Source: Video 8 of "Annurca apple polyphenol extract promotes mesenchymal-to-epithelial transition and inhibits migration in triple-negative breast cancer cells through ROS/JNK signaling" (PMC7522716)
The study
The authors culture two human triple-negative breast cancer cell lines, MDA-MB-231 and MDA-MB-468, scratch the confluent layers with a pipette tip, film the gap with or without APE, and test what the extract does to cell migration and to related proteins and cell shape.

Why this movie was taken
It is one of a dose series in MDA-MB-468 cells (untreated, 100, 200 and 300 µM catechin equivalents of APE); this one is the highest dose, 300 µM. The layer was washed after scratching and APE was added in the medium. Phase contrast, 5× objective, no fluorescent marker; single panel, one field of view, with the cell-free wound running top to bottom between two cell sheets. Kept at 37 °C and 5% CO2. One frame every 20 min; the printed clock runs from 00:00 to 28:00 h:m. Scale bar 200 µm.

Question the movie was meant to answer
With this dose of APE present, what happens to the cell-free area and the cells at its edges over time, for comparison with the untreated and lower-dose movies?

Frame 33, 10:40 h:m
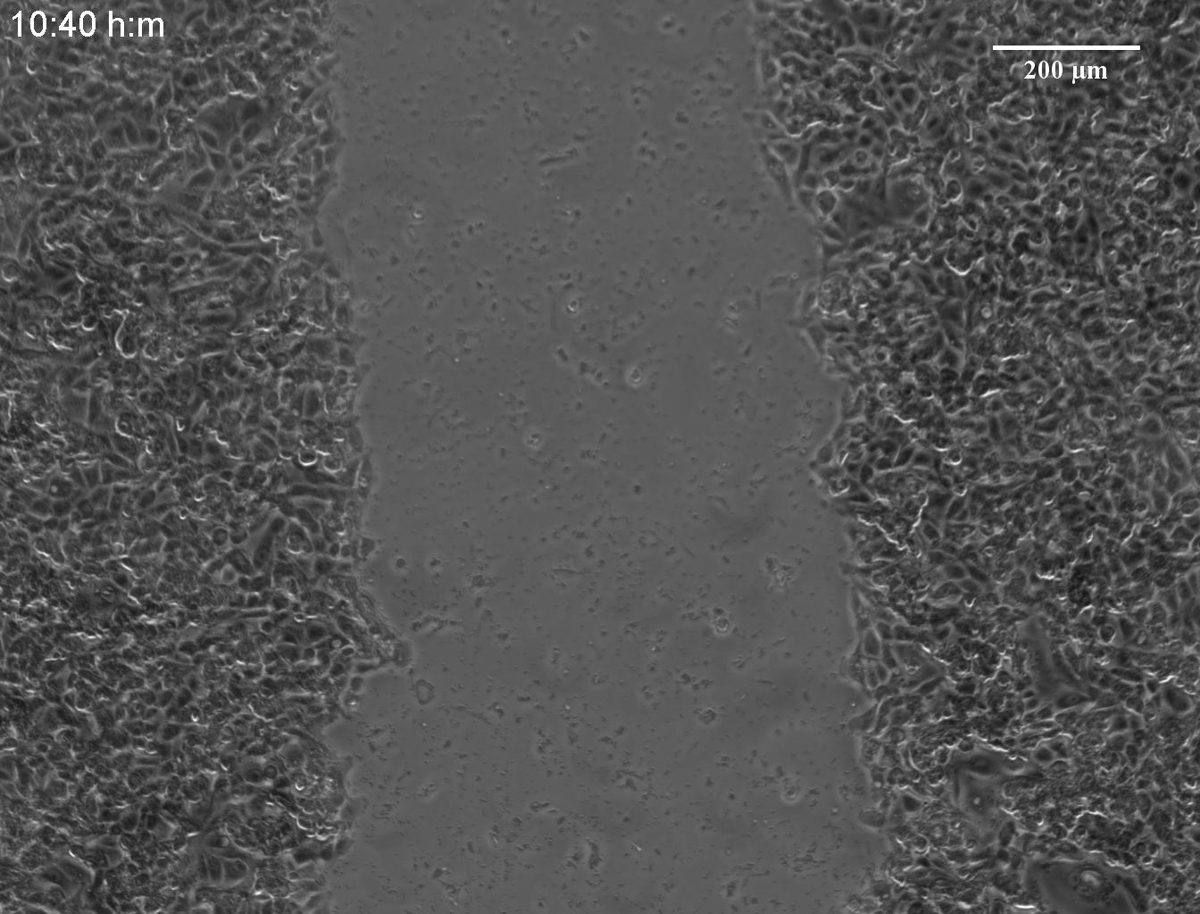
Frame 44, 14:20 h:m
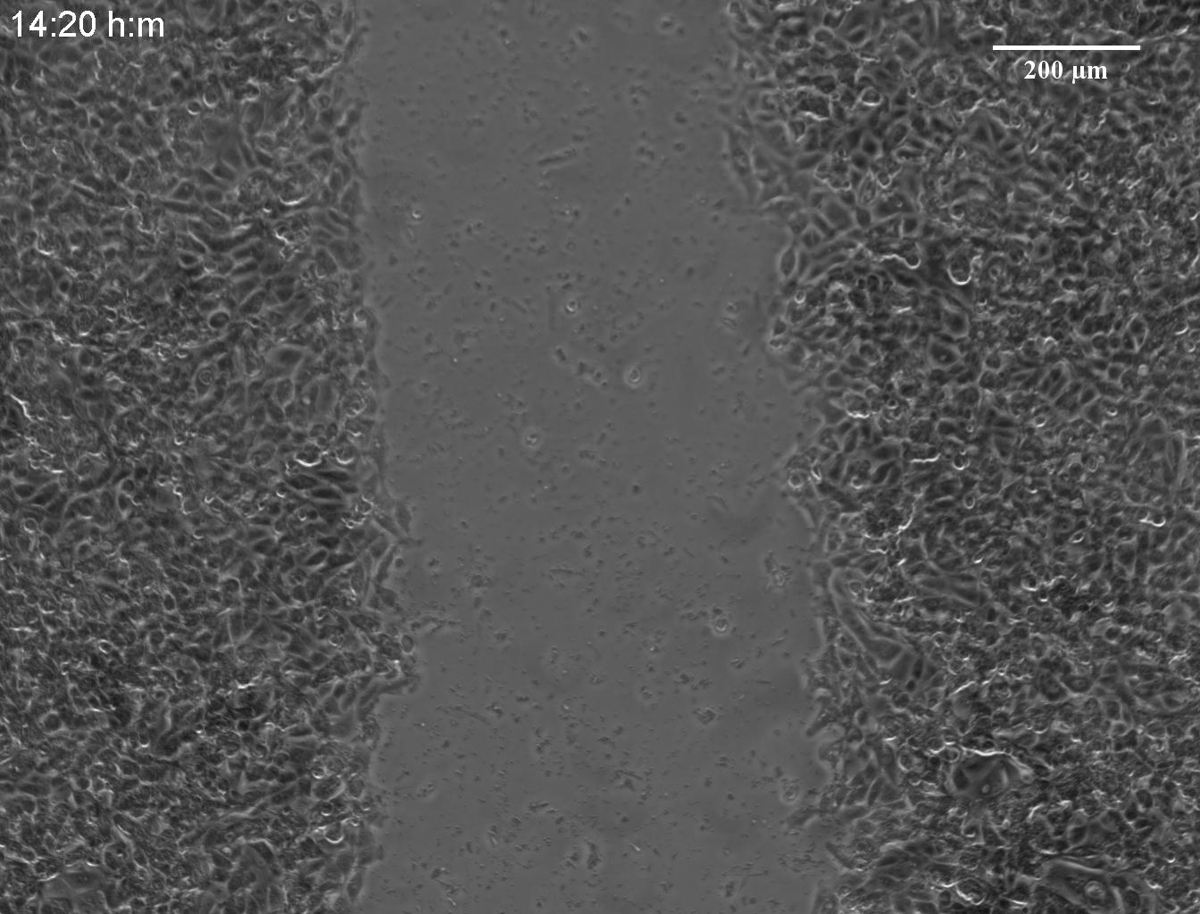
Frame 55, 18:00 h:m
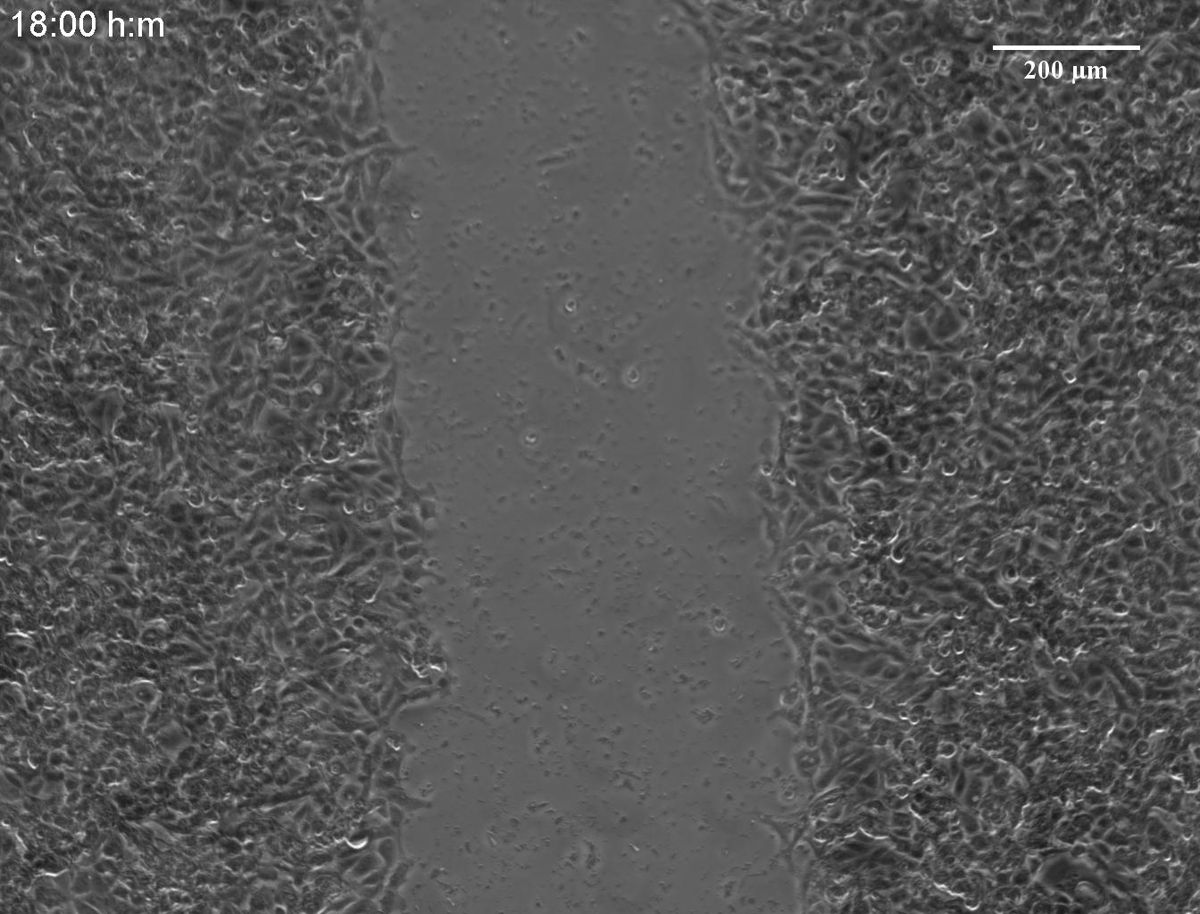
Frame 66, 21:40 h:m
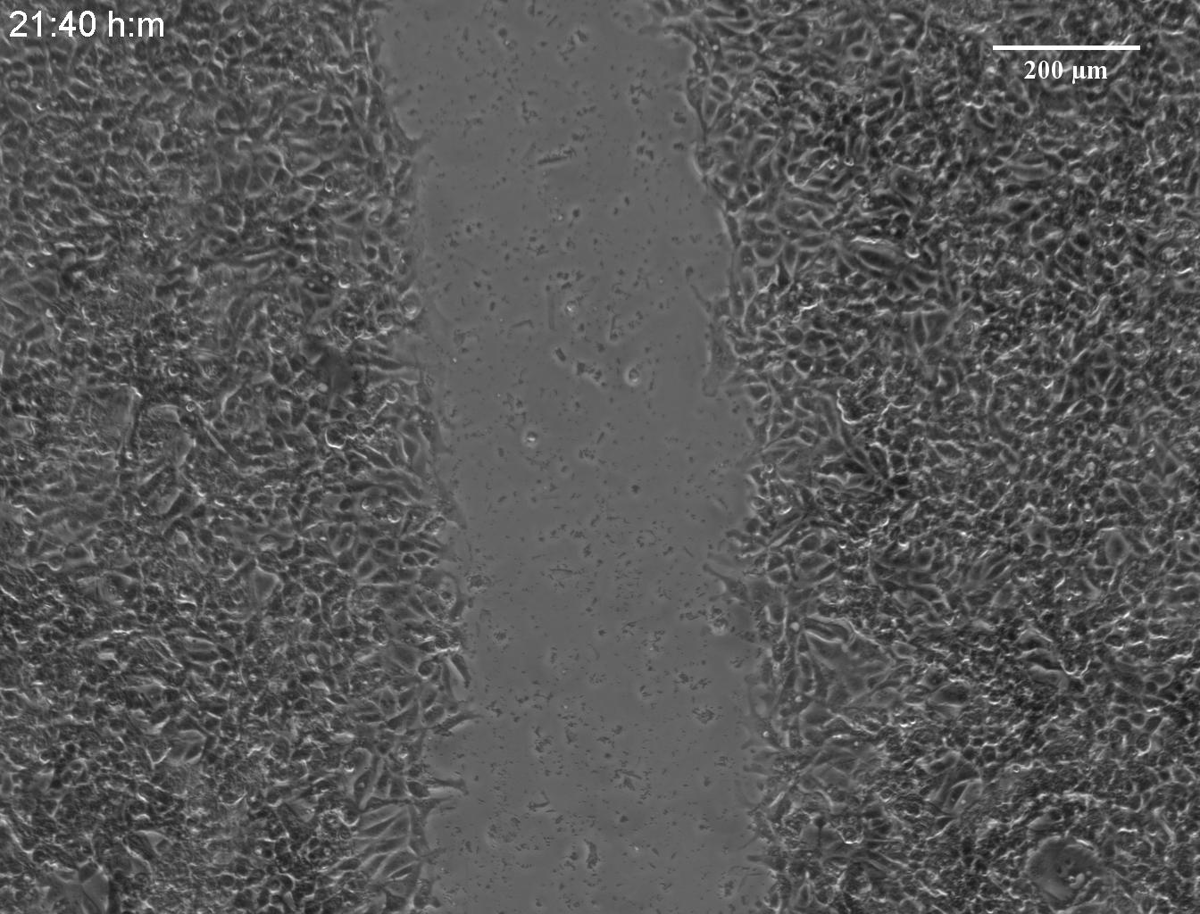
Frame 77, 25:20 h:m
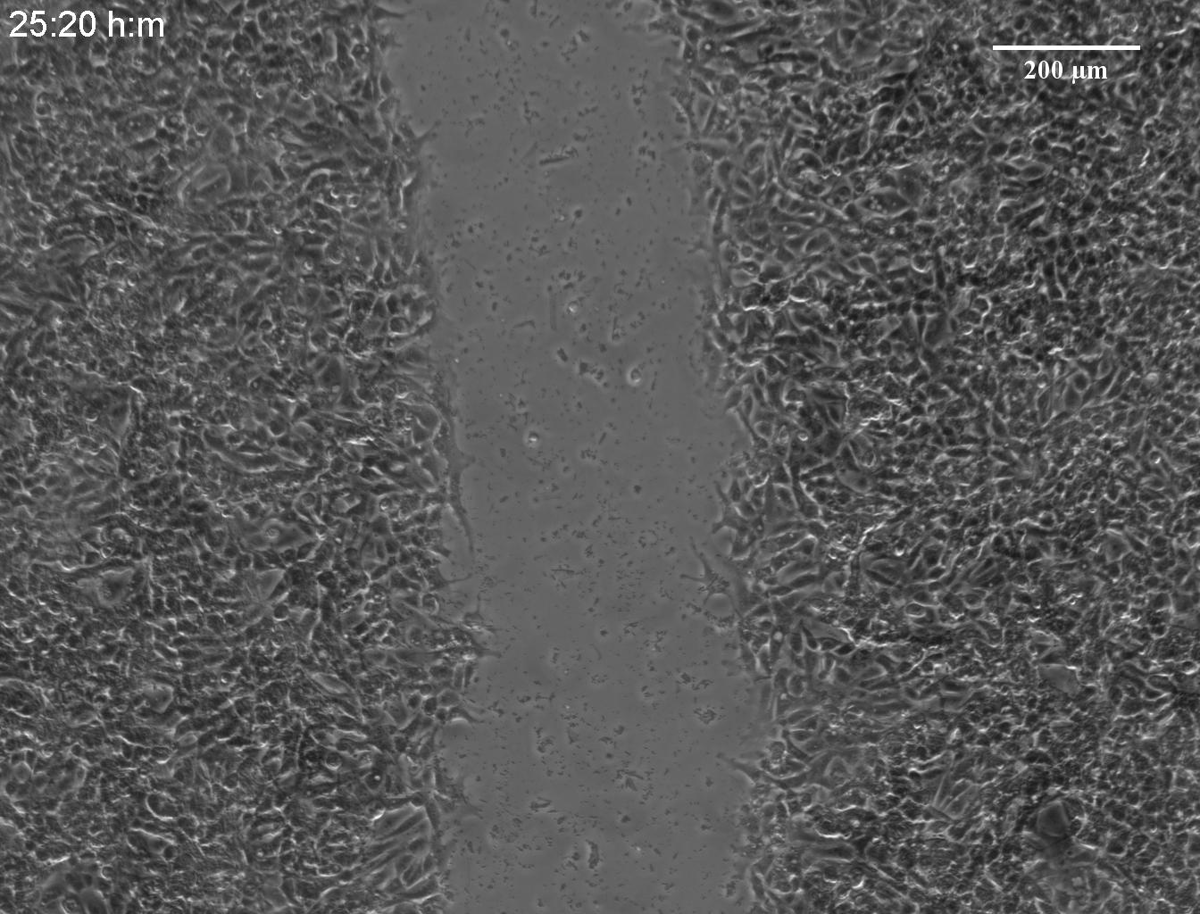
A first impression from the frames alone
Ridges behind the right front stay almost fixed while the margin advances away from them. Seen: a short bright ridge just behind the right bulge holds nearly the same place relative to fixed debris from about 10:20 to 21:20. A second, ringed ridge just above it does so from about 14:20 to 25:20. Over these hours the local margin advances by roughly 100 µm or more, so the band between ridge and edge widens severalfold and fills with larger, flatter, elongated cells. Inference: here closure comes mainly from extension of a marginal band (spreading, rearrangement or added cells) and not from the whole sheet moving forward. The notes describe followers being pulled along and the spread cell behind the upper right front being carried forward, so transport may differ along one margin. A band stretching from an anchored rear could also run out of slack and help explain the late slowing.

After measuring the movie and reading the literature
Wound edge outruns the cells behind it
In this scratch-wound movie cells near the wound edge move forward faster than cells further back, so the strip behind the edge widens; this also happens in the one untreated movie, and only one of the two "fixed" landmarks is really nearly fixed.

Two limits come first. Of the two ridges that the reader took as fixed, one is. And the "larger, flatter cells" filling the band are visible but not shown by measurement: one size measure failed validation and another, too insensitive, found almost no difference.

The geometry is right. With stage drift removed (under 4 µm over these frames), the distance from ridge position to margin rises from about 65 to 190-200 µm in 11 h. The ringed group, B, is a slow landmark: it shifts 1-15 µm in 11 h, while tissue at that depth in the right sheet moves a median of 58 µm. Ridge A is a succession of cell borders. The one seen at 10:20 travels 71 µm forward, and the one seen at 21:20 came from 50 µm deeper, so the reader's refuting condition is largely met there.

Particle image velocimetry, checked on a uniform shift, shows the sheet. From 10:20 to 21:20 the right sheet moves about 7 µm/h near the edge, 3.3 at 150-200 µm and 1.1 beyond 300 µm. Tissue starting 66 µm back follows for 58 µm while the edge advances 112 µm. Advance here is roughly half transport and half widening of the outer band. The split is approximate, because velocimetry may miss fast or reshaping cells.

Across four MDA-MB-468 movies the gradient appears in 8 of 8 sheets at frames 5-32 and 8 of 8 at 32-65, but clearly in 2 of 8 at 67-85. It does not need the extract: in the single untreated movie tissue at that depth follows even less (32-35 µm against 118-132 µm). One field per dose cannot test a drug effect on its size.

Whether a stretched band runs out of slack is untested and mixed: late on, the right sheet keeps a gradient, whereas in the left sheet edge and rear move alike, and the control also slows.

What fills the band is unknown. At the control doubling time (47 h) division would give about 1.18-fold growth against a 1.9-fold widening, so spreading, un-piling or rearrangement is inferred.

The source paper analyses cell-free area and a front model. The gradient is already established elsewhere (PMC5990758), as are stretching behind a tumour-cell wound edge (PMC4109844) and enlarged front cells (PMC7591531). What remains is the same behaviour in this cell line and one slow clump.

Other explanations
1. Optical ridge stays while cells pass (the reader's refuter): largely true for ridge A, about 80% there; unlikely for B, where local tracers are slow too.
2. Stage drift or registration: excluded for frames 32-77, drift under 4 µm.
3. PIV bias toward zero makes the gradient: contributes, unlikely to be all of it (about 10%); a chained match of 71 µm agrees with the PIV tracer of 63 µm at A, and kymographs show streaks that steepen inward.
4. APE stops rear cells following: not needed. In the one untreated movie tracers from 66 µm moved 32-35 µm against edges of 118-132, a smaller share than at 300 µM. With one field per dose an added drug effect cannot be ruled in or out; two edge jumps from single cells or debris affect the control edge.
5. Band runs out of slack and slows closure: untested and mixed (about 15%). For: the right sheet at frames 67-85 keeps a gradient (3.6-4.1 µm/h near the edge, 1.0 at 200-250 µm). Against: in the left sheet edge (2.6) and tissue 100-200 µm back (2.6-1.9) move alike, and the control left edge also slows, 12.4 -> 3.5.
6. Bright ridges in general mark slow tissue: at 50-100 µm yes in this movie (4.3 v 6.3 µm/h), in 0 of 3 others; at 100-150 µm no here (4.8 v 4.6).
7. Division fills the band: too little at the cited doubling time (inference).

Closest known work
PMC5990758 (opened), nearest: states as known that cell velocity decreases with distance from the moving front while density increases; same gradient, but in confined strips with nuclear density measured. PMC4109844 (opened): DA3 tumour and MDCK scratch assays with stretching (strain-rate) moving back from the edge, and larger, more elongated cells after HGF/SF; same kind of velocity-gradient measure, other lines and stimulus. PMC7591531 (opened): MDCKII front cells enlarge, elongate and speed up while the centre stays slow. PMC4506581 (abstract only): separates motility and proliferation by a Fisher-Kolmogorov fit. Left as new: the same gradient in MDA-MB-468 in these movies, and one slow clump (n = 1). Searches for clumps and for this line's velocity field returned no match; these are limited title/abstract searches.

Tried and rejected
Ridge A as a fixed landmark: rejected by chained matching both ways. Bright-ridge windows as generally slow: not general. Cell density by blob counting: discarded, failed the magnification check. Texture spacing: too insensitive. APE as necessary for the gradient: rejected by the one control movie. Edge glitches from debris were handled with a 61-row median; some remain in other movies. Not done: mitosis counts, search for clumps in other movies, PIV validation on decorrelating texture.

